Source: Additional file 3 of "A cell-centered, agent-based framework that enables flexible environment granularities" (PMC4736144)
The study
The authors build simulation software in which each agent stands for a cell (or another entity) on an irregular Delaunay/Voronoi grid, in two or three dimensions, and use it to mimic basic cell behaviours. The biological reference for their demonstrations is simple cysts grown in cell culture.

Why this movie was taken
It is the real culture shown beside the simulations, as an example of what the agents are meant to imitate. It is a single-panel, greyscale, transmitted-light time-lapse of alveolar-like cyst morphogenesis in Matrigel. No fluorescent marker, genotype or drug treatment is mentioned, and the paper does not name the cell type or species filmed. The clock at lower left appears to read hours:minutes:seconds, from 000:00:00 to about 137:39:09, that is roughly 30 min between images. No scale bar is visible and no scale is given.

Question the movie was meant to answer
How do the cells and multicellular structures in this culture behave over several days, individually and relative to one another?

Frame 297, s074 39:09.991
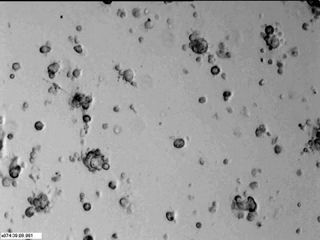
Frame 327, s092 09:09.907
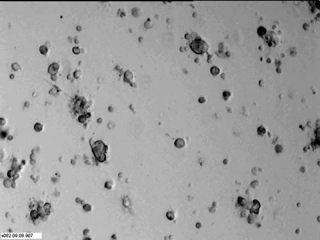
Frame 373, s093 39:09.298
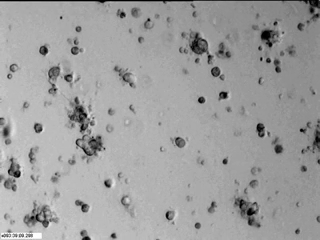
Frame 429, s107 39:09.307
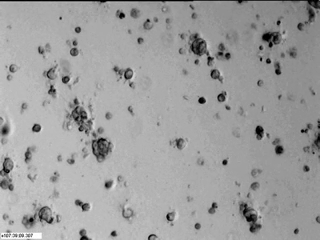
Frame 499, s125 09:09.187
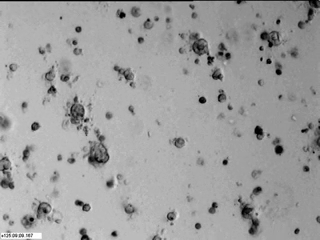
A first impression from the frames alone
Large aggregate reaches toward a neighbour, almost touches it, then retracts and moves away without fusing. Seen: the mass pushes broad, smooth, pale lobes toward the upper-left cluster (about 90-94 h), and small cells nearly bridge the gap. By frame 392 the lobes have largely retracted. By frames 408-429 the body is rounded and displaced away from the cluster. Early in the movie, neighbouring clumps that came this close fused (9-13 h). Inference: aggregates may lose the ability to fuse as they mature, for example through basement membrane on their outer faces, or may show contact-inhibition-like repulsion at the scale of a whole aggregate. Simple elastic recoil or a depth mismatch are the main alternatives. An agent model with constant adhesion would not predict this change.

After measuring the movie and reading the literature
Turning cell mass touches neighbour without fusing
In one event in one movie, a turning clump of (probably lung) cells drifts up to a neighbouring clump, stays linked to it in the image by small cells for about 18 hours, and then drifts off without fusing, although two other small bodies had joined clusters nearby only 10-15 hours earlier.

This rests on one event in one movie, in one focal plane. Depth, basement membrane and adhesion were not imaged, so why the two bodies did not fuse is untested.

What is seen: a large mass on the left of this Matrigel culture comes up to its upper-left neighbour on the fourth day. Between frames 301 and 373 (about 75-93 h; 15 min per frame) the centroids close from 57 to 31 px and the outlines come to abut. They stay at 1-2 px in projection, linked by small cells, until about frame 441, some 18 h. The retreat was placed too early: over frames 405-429 the distance rises only from 31 to 35 px, and the mass mostly slides sideways. It parts at about 110-120 h, partly returns, and leaves again. The bodies never fuse.

The pale lobes are real, but aimed reaching is not shown. The brightest sector of the mass lay left of the neighbour's bearing until frame 385 and right of it from 390, and pale lobes later faced elsewhere. It jumps, so it is not one lobe followed smoothly. The mass turns about 215 degrees counter-clockwise over frames 271-345, pauses, and then turns clockwise by 160-290 degrees, depending on the radius used. I first thought contact might set off this reversal. A check in 4 h windows speaks against that: the mass changed its sense of rotation three times and only one change came as the gap closed.

Has fusion been lost with age? One clear early pair fused at 9-13 h. Of four late contacts scored by eye, two joined (about 77-83 h), one of these partly parting later, and two, including this pair, did not fuse. Those that joined were smaller bodies. This rules out a complete loss of fusion by 77 h and is too few to show a decline.

The best account is a turning, motile aggregate drifting into loose contact and out again, with late fusion variable.

The source paper says that cysts rotate and move, and points to one rotating in this quadrant, perhaps this one; it does not describe this contact. The movie fits the listing of Video S4 of the same laboratory's study of human alveolar type II cells, which reports cluster fusion and convergence. The nearest known result is in intestinal organoids, where fusion and migration become occasional while rotation persists; mature, coated ovarian spheroids do not coalesce. What remains is one further example, which a z-stack and a blinded score of all contacts would settle.

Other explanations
Contributors may overlap, so these do not sum to 100. (1) Maturation or surface basement membrane blocks fusion: ~20% as main cause. For: published in another system with stains (PMC8358442); 2 of 4 late contacts did not fuse. Against: 2 of 4 late contacts joined. Untested: no stain. (2) Different depths, never truly meeting: ~30% as contributor. For: single plane, some nearby cells blurred. Against: both bodies are largely sharp together and small cells span the gap. Not excluded. (3) Contact repulsion: ~4%. For: rotation pauses and changes sign as the gap closes. Against: 2 of 3 sign changes occur without closing, contact lasts ~18 h, other clusters also change sign. (4) Elastic recoil of matrix or bridging cells: ~15%. Against: first displacement is sideways and separation is hours later. Untested: matrix not visible. (5) Drift or splice: <2%; the clock skip lies ~90 frames earlier.

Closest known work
Nearest: PMC6514079 (opened by passages). Chicken intestinal organoids in Matrigel migrate, rotate, bump and fuse; over time fusion and migration became occasional while rotation persisted. Same trend. Differs: tissue; no contact-then-part event in the passages read. PMC2653231 (opened by passages): same laboratory, primary human alveolar type II cells; clusters move, fuse, rearrange and converge (Video S4, ~66 h, lower-left). Video S4 is 4.89 MB, six days, 15 min interval; the source file is 4779 kb at 15 min, so probably the same recording (inference; not compared frame by frame). No failed fusion in passages read. PMC8358442 (opened by passages): young ovarian cancer spheroids coalesce, mature ones with a basement-membrane coat do not; same idea, tested; different cells, in suspension. PMC7387529 (listing only, not opened): spheroid fusion beyond the liquid-drop model. PMC2696420 (opened by passages): MDCK model; cites Yu et al. 2007, which the search did not return. What is left: one described example of ~18 h projected contact followed by parting in an alveolar-like culture.

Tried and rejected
First two segmentations merged the bodies after about frame 361; replaced by marker-propagated watershed. Farthest-point tip angle and mask-radius map rejected: they catch debris and attached cells. Directed reaching not supported by lobe azimuth, though the azimuth jumps. Complete loss of fusion with age rejected: 2 of 4 late contacts joined. Contact-triggered reversal tested in 4 h windows: 2 of 3 reversals without closing, so downgraded. Rotation of other clusters used fixed-radius centroid tracking, which is rough. No blinded whole-field score of contacts was made, so no fusion rate is claimed. Correction to my first version: I wrote that the clock was continuous; it skips ~55 min near frames 261-264. Searches on rotation reversal gave nothing on contact-triggered reversal.

